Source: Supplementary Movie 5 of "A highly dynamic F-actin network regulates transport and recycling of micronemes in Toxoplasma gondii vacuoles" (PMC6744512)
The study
The authors label a microneme protein, MIC2, and F-actin in the parasite Toxoplasma gondii growing inside human fibroblasts (HFF), and ask what happens to micronemes (secretory organelles) while the parasites replicate within their parasitophorous vacuole (PV).

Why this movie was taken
It is part of the live description of MIC2 vesicles and F-actin in a large, many-parasite PV, with no drug treatment mentioned. Green is MIC2 (MIC2-Halo, labelled with a dye); magenta is F-actin, shown by an actin-binding chromobody. The colours are display colours. Live structured illumination microscopy (SIM). Left panel: the PV with its parasites. Right panel: an enlarged view, apparently of the central region; the file description says the F-actin filmed lies in the residual body, the material left between the parasites' posterior ends. The printed clock runs from 0 to about 5 min 7 s over 120 frames, about 2.6 s apart. Scale bar 1 µm in the right panel.

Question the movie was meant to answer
How do MIC2 vesicles and F-actin behave over time in the PV, and how do they relate to each other in space?

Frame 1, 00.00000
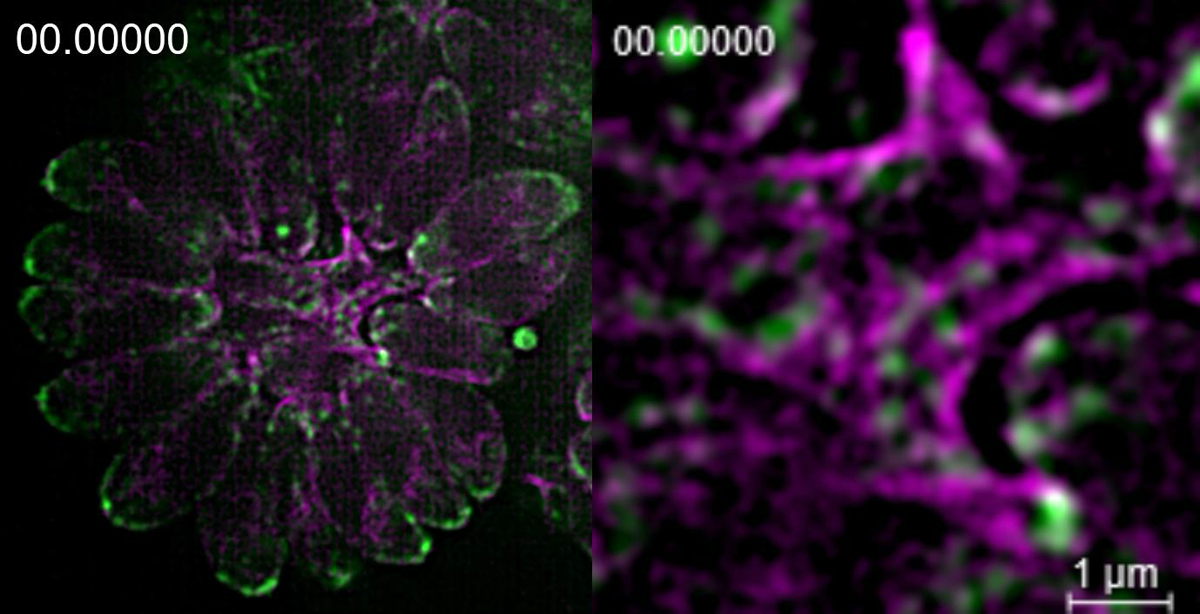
Toxoplasma tachyzoites divide inside a vacuole in the fibroblast, each mother building two daughters within itself, and after several rounds the progeny stay joined at their posterior ends through a residual body, forming a rosette. Here a dozen or more parasites radiate from one centre, so this vacuole is already several divisions old. MIC2, an adhesin carried in micronemes for secretion during motility and invasion, caps many of the outward-facing apical ends, where micronemes are normally stored. It also appears as discrete puncta around the basal poles and within the residual body, far from the site of secretion.

F-actin, reported by the chromobody, is densest at the centre: cables and a finer meshwork fill the residual body, and strands run outward between and along the parasites. From other work, this network connects parasites and supports material exchange and synchronous division. In the enlarged view, MIC2 puncta a few hundred nanometres across sit in the meshwork or against its strands, and one thick cable curves around a neighbouring parasite's rounded basal end.

The puncta are probably vesicles, perhaps maternal micronemes left over or being recycled between parasites. One frame shows proximity, not attachment; the test is whether puncta move along F-actin or merely jostle within it.

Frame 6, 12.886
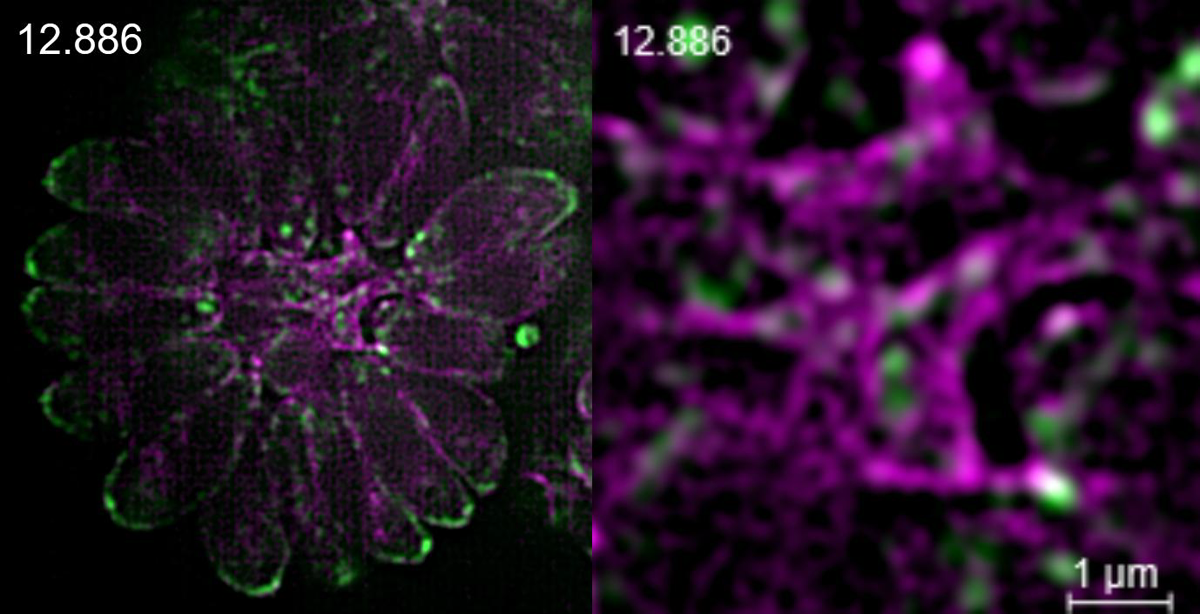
The residual body's actin network is remodelling within seconds, while several MIC2 vesicles beside it hardly travel. At the top of the enlarged region, the cable's long side arm fades into diffuse mesh by about 10 s, and its tapered spike shrinks to a compact focus. The cable bordering the nearby parasite's basal end persists but straightens. This could reflect filament turnover or unbundling, perhaps with myosin pulling, although a cable tilting out of the thin optical section would look similar.

Two MIC2 puncta remain aligned along the oblique strand, and another holds its place in the mesh throughout. The brightest MIC2 focus shifts about 0.3 µm, staying at the end of the lower cable, so it may be tethered there or simply confined. Nothing yet shows sustained runs along F-actin; these vesicles look held or hindered by the network. The apical MIC2 caps keep their positions, with no sign of emptying over 13 s.

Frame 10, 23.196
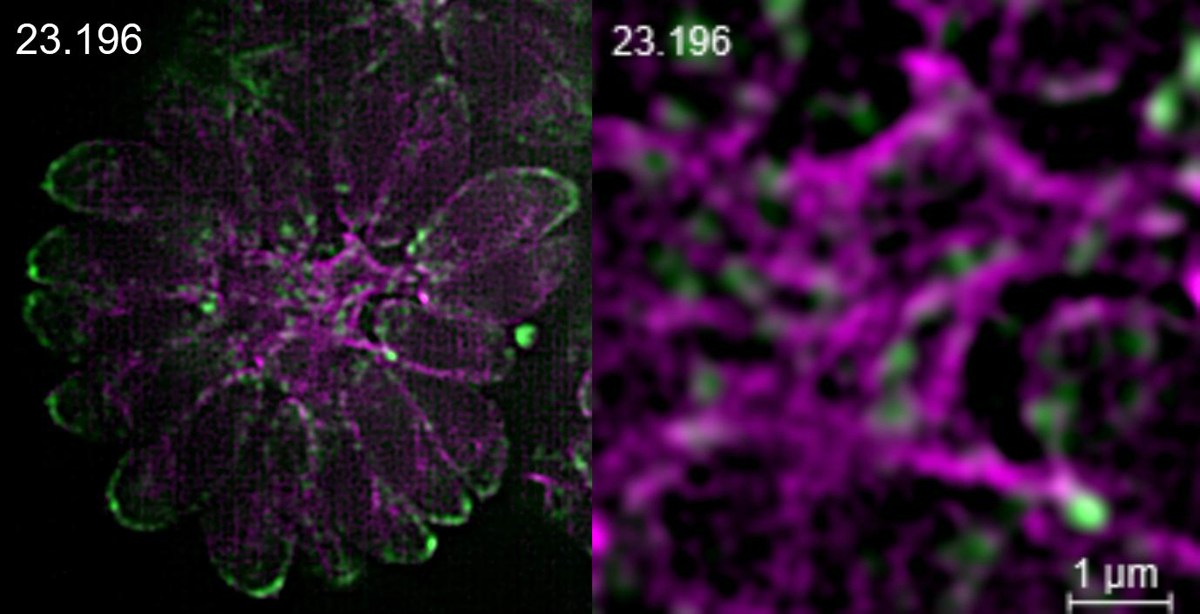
The residual body's actin keeps rearranging, and cables now form as well as fade. At the top of the enlarged region, the compact F-actin focus becomes the apex of two diverging arms, which emerge from diffuse mesh after about 18 s. The side-arm loss noted earlier therefore was not a lasting dismantling. Filaments may be polymerising or rebundling there, though cables swinging back into the optical section would look similar.

The brightest MIC2 focus moves about 0.4 µm farther from the centre, along the neighbouring parasite's basal side, while the lower cable tilts and continues to end at it. Their joint movement strengthens the case for tethering, probably with cable and vesicle shifting together rather than the vesicle gliding along a fixed track; passive drift of both remains possible.

By contrast, the stacked pair of MIC2 puncta in the mesh stays put as filaments rearrange around it. Weaker MIC2 puncta nearby change too much between frames to follow reliably.

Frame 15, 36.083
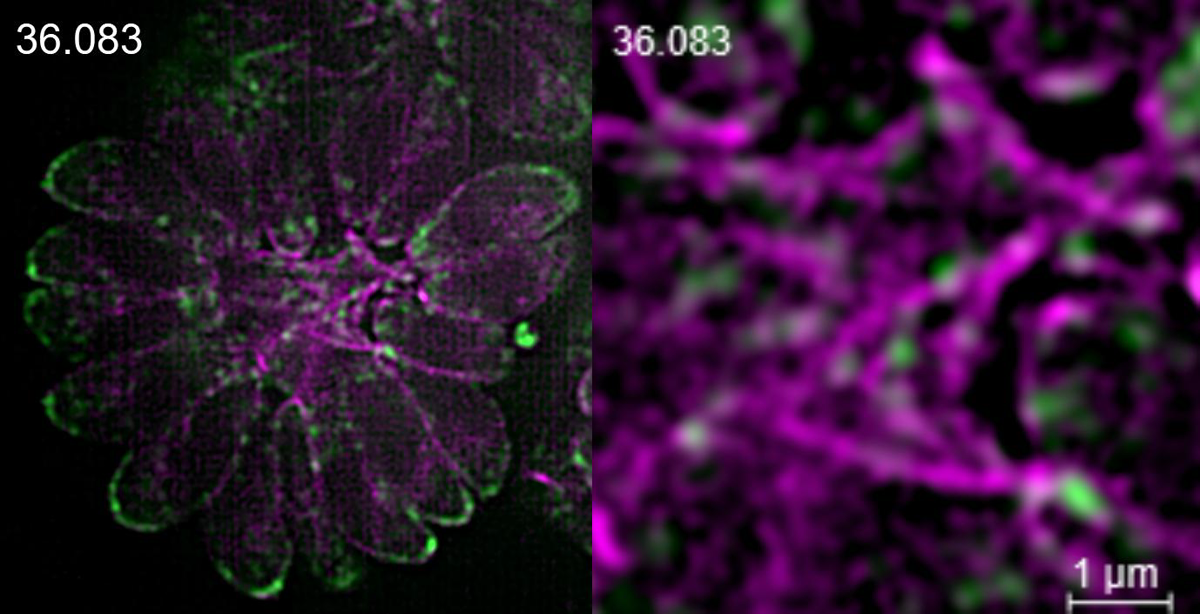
The residual body's actin is resolving from diffuse mesh into longer cables. The oblique strand bordering the nearby parasite's basal end becomes a thick bundle reaching toward the upper arm by about 33 s, while the lower cable lengthens back across the centre. Crosslinking or myosin tension could gather filaments this way. However, another parasite's F-actin-rimmed basal end also appears from about 28 s, so part of the change may be the vacuole's contents shifting through the optical section.

The MIC2 vesicles do not follow this reorganisation. The upper punctum of the stacked pair holds its place, its partner fades without an obvious exit path, and the punctum beside the oblique strand stays within a few tenths of a micrometre as the bundle thickens. The brightest vesicle has nearly stopped. Thinner F-actin continues past it along the parasite's side, so my earlier statement that the cable ends there was too strong; the vesicle probably sits on or against it. Proximity persists, still without a directed run.

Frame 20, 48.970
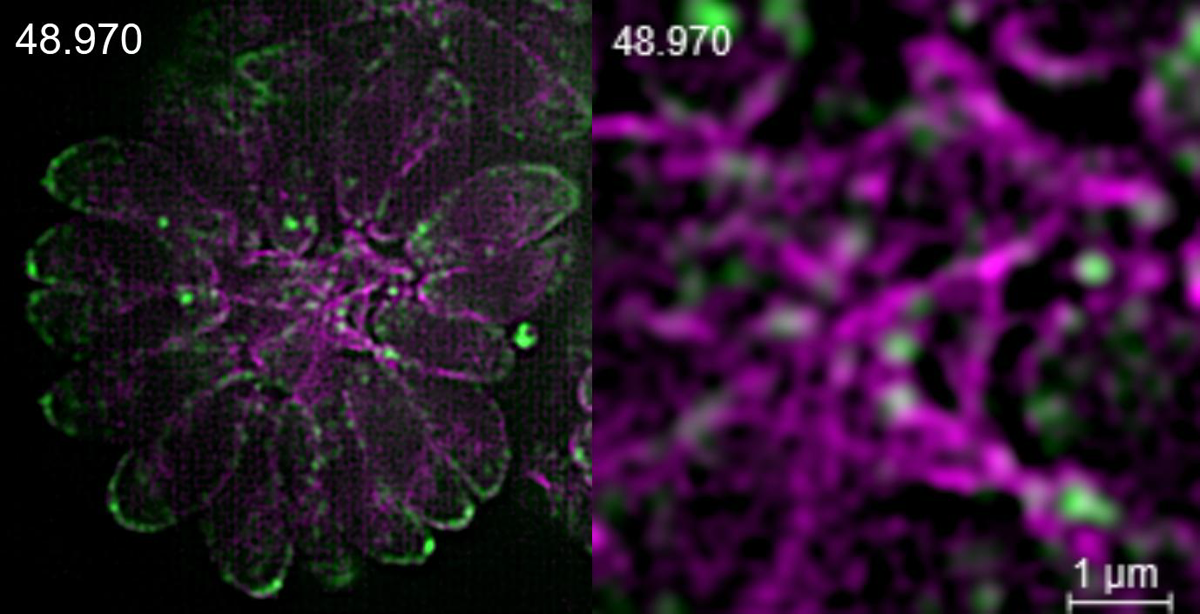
The residual body's actin joins into a continuous cable, then branches into a more open frame. By 41 s the oblique bundle runs unbroken from the central mesh to the upper arm; by 49 s its outer part thins, while a strand along the neighbouring parasite's basal end links it to the lower cable, whose inward extension has faded into mesh. Bundling and turnover could produce this, as could filaments tilting through the section.

The MIC2 vesicles again stay almost in place. The lower partner of the stacked pair returns at its old position, so its earlier fading was probably loss of focus, not departure. The punctum beside the oblique strand fades instead. Another, across the gap, brightens while shifting only about 0.2 µm and ends in an F-actin-poor pocket, so visible cable contact is not needed to hold a vesicle there. Other MIC2 foci near basal ends elsewhere also brighten, suggesting a shared focal shift rather than new delivery.

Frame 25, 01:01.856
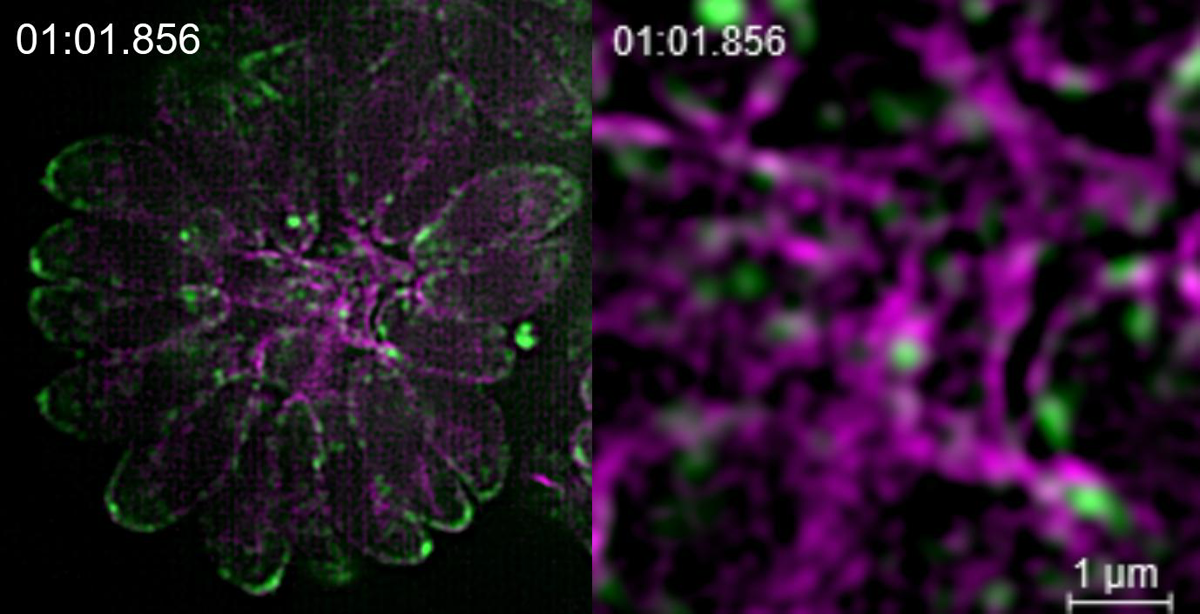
The residual body's actin shifts from a cable crossing the mesh to one lining its edge. The oblique bundle breaks into short pieces by about 54 s, while the strand facing the neighbouring parasite's basal end persists and broadens. From about 54 s, a thinner F-actin line becomes clearer across a narrow dark cleft, following the parasite's rounded end. The cleft probably separates residual-body actin from actin at the parasite's own periphery; filament turnover and a small focal shift could both contribute.

Outside the enlarged region, one bright MIC2 vesicle makes a first directed run. It leaves its parked position along a parasite's flank on the opposite side of the rosette and travels about 0.8 µm inward between 0:49 and 0:57, about 0.1 µm/s, then stops beside MIC2 foci nearer the parasite's base. A motor could pull it, or moving filaments could carry it. In the residual body the vesicles make no such run. The upper punctum of the stacked pair stays put as the bundle beside it disperses and F-actin gathers against it, so that bundle was not its only anchor. The punctum in the F-actin-poor pocket moves about 0.3 µm, dims and elongates along the parasite's rim.

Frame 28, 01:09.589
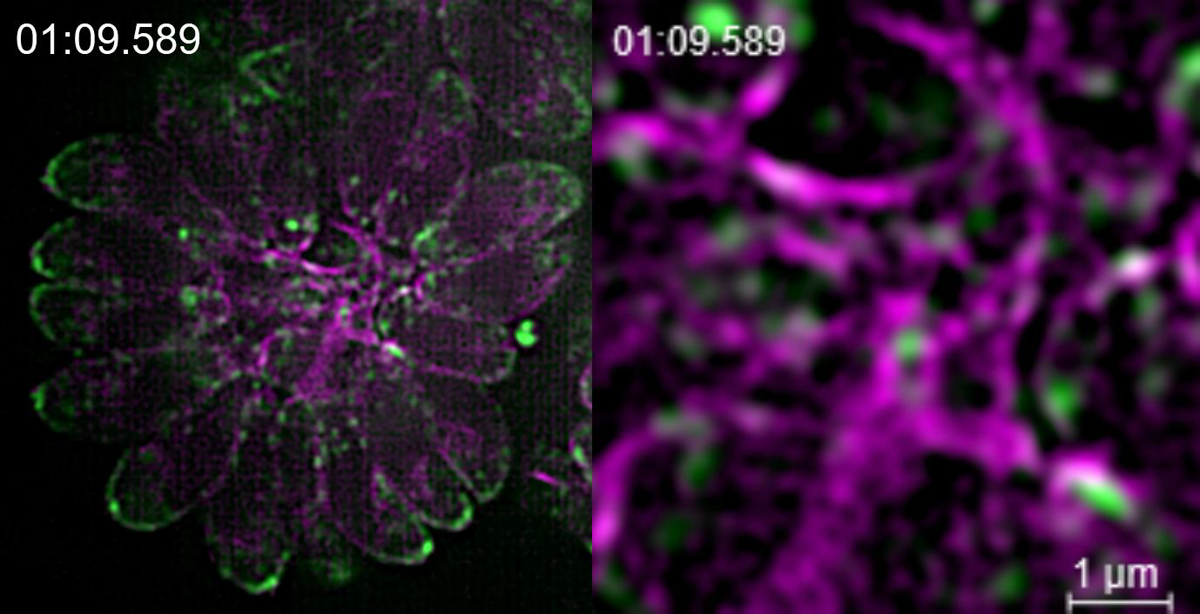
The residual body's actin is concentrating along the rounded basal ends of the parasites it joins. At the top of the enlarged region, mesh sharpens by about 1:07 into a curved cable under one parasite's base, and another arm becomes a long strand reaching toward the dark cleft. The strand lining the cleft, broad a few seconds ago, thins and breaks up. Bundling under tension could do this, but outlines of lower parasites also give way to MIC2 puncta around 1:07, so the optical section has probably shifted too.

The upper punctum of the stacked pair stays put as F-actin condenses on both sides of it, its partner faint just below, which fits caging by the mesh. The brightest vesicle also holds its place although a gap opens between it and the lower cable, an F-actin patch remaining against it. That weakens tethering to this cable; local actin or the parasite's surface may hold it. Across the cleft, the elongated punctum rounds up and now overlaps F-actin almost in place, suggesting actin came to the vesicle.

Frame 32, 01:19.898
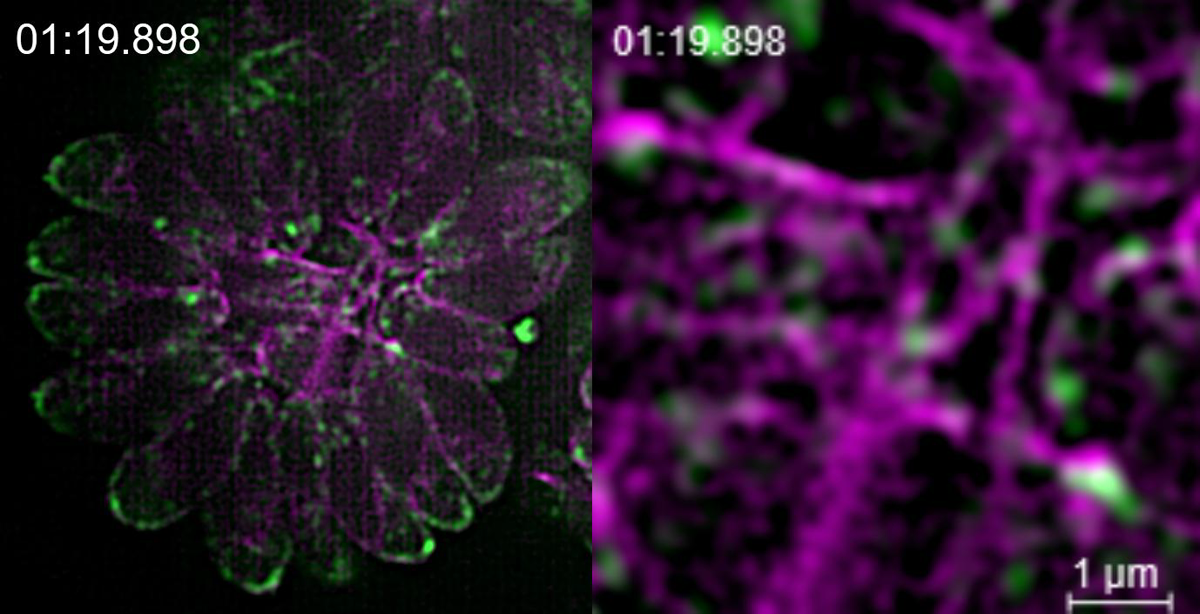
The residual body's actin is pulling out into straight cables that link the parasites' bases, while open gaps appear between them. Under one parasite's base, the curved cable flattens over about 10 s and lines up with the side arm, which suggests tension from myosin or from shifting neighbours. Beside the dark cleft, the fragmented strand reforms by about 1:17 into a long cable. The crosslink from it to the central mesh breaks, leaving a short stub, although a focal change may again contribute.

The stacked MIC2 pair stays put as its surrounding actin thins, and a short F-actin piece appears against the upper punctum. The brightest vesicle also holds still while actin reconnects to it, so that gap was temporary. Across the cleft, the rim punctum loses some F-actin overlap and elongates again, so contact there is transient. On the opposite side of the rosette, the MIC2 vesicle that ran inward now reverses: it leaves its stop after 1:15, is drawn out into a streak along its path at 1:17, and is compact again about 0.9 µm farther out at 1:20, retracing its earlier route at about 0.17 µm/s. The streak links start and end, so this is one vesicle moving rather than another coming into focus. F-actin is weakly raised along this route, so transport on or with filaments is plausible but not shown.

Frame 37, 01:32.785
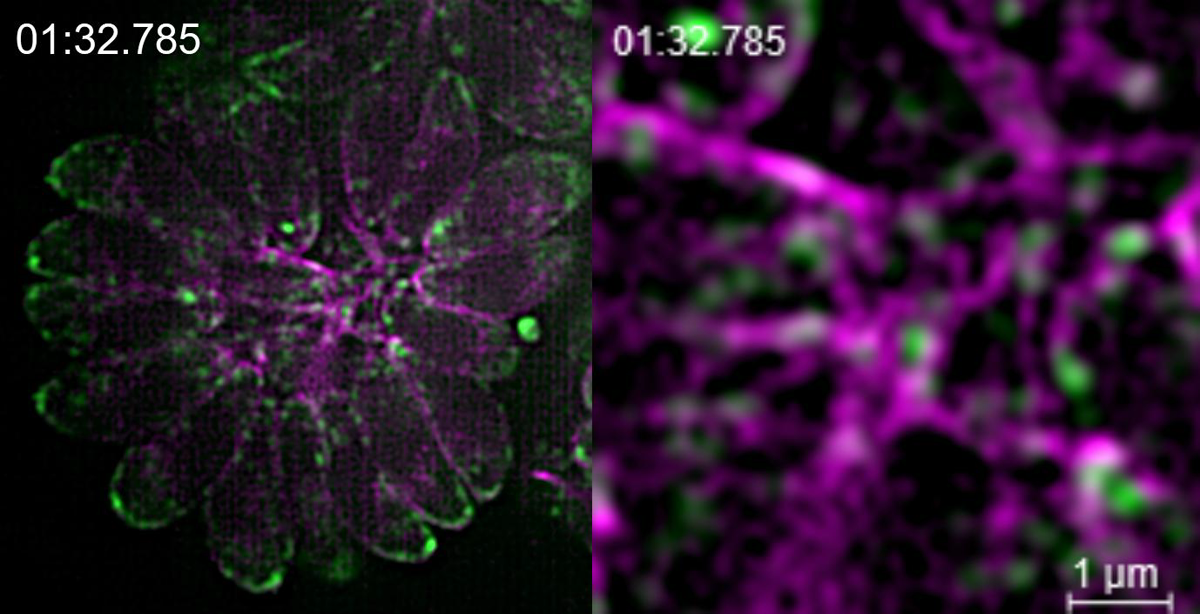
The residual body's actin reconnects across its centre as the long cable beside the dark cleft thins to faint strands. By about 1:25 a cable from the side and an arch around a dark pocket meet near the stacked MIC2 pair. An oblique strand then extends from this junction by 1:30, restoring the kind of crosslink lost earlier. Rebundling of existing filaments or new assembly could do this; parasite outlines sharpen at the top of the vacuole too, so a focal shift probably contributes.

The upper stacked punctum brightens in place as F-actin converges around it, again favouring caging over transport. The brightest vesicle's MIC2 signal moves about 0.2–0.3 µm outward, leaving an F-actin patch on its inner side: they adjoin rather than coincide. Across the cleft, the rim punctum stays put while thin F-actin persists at its inner end. The vesicle on the other parasite's flank behaves differently: after a pause of a few seconds it goes on outward, reaching about 1.7 µm from its stop by 1:28, so its motion is directed, with pauses. A dimmer focus about 1.1 µm out at 1:30 may be the same vesicle turning back, or another one.

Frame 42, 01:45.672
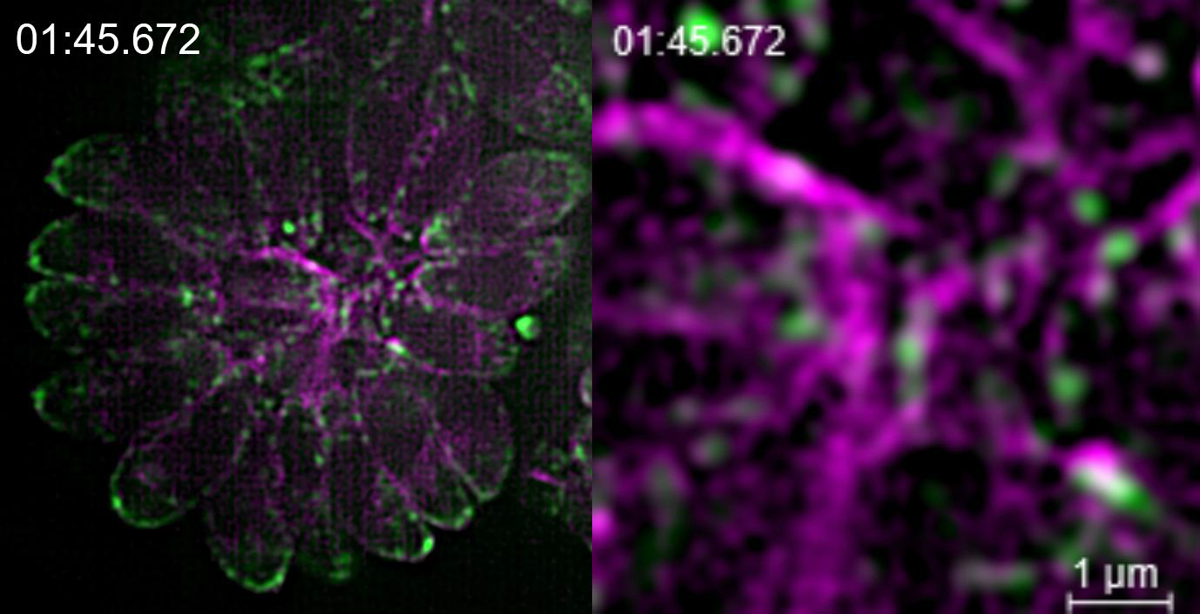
The residual body's actin is rerouting its central connections. The side cable that had fed the junction fades into mesh by about 1:38, while a new strand drops from the thick cable under one parasite's base and joins the central mesh by about 1:40. It then broadens into a band running past the stacked MIC2 pair, as the oblique strand shortens and the arch around the dark pocket weakens. Filaments are probably rebundling onto a new path, although an existing cable tilting into focus could look the same. The thick cable persists throughout, so not all bundles turn over at this pace.

The upper stacked punctum holds its place through this exchange of neighbours, again favouring caging. Where the side cable fades, a MIC2 punctum sharpens and stays put, so it does not need that cable to remain there. The brightest vesicle's MIC2 overlaps its F-actin patch again from about 1:38, so the separation I described was temporary. The rim punctum barely moves. On the far flank the dim MIC2 focus lingers about 1.1 µm out, weak or lost by the end, and no new run starts.

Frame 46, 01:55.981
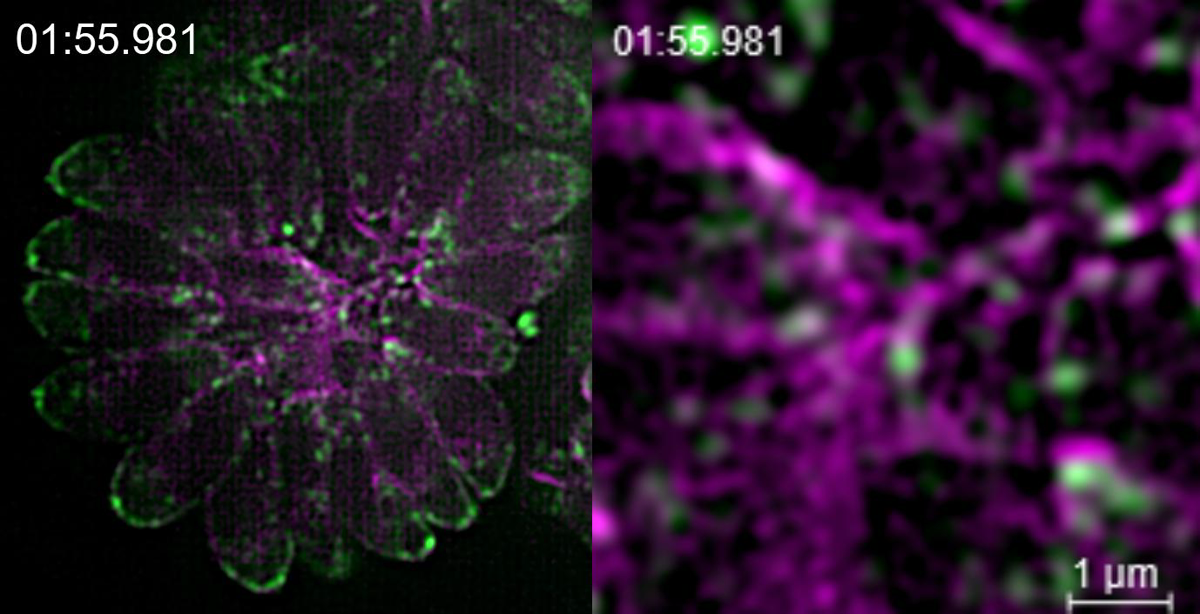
The residual body's actin switches its central link again: the band past the stacked MIC2 pair loosens into diffuse mesh, while the shortened oblique strand extends outward. By about 1:51 this strand runs from the upper stacked punctum to a cable on the opposite side, and by 1:56 it is dimmer and beaded. The thick cable under one parasite's base also dims and frays, so even this longer-lived bundle changes. Filament release and rebundling could explain the exchange, with some focal drift.

The upper stacked punctum moves only about 0.1 µm, now at the strand's inner end. Where the strand meets the opposite cable, another MIC2 punctum shifts about 0.2 µm and gains F-actin overlap. A brief MIC2 streak lies along the strand around 1:51–1:53, too short-lived to establish transport. The brightest vesicle and its F-actin patch shift together by about 0.2 µm, but overlap less, and the MIC2 resolves into two adjoining foci. They may be neighbouring vesicles rather than one dividing, so "vesicle" in my earlier notes may mean a small cluster.

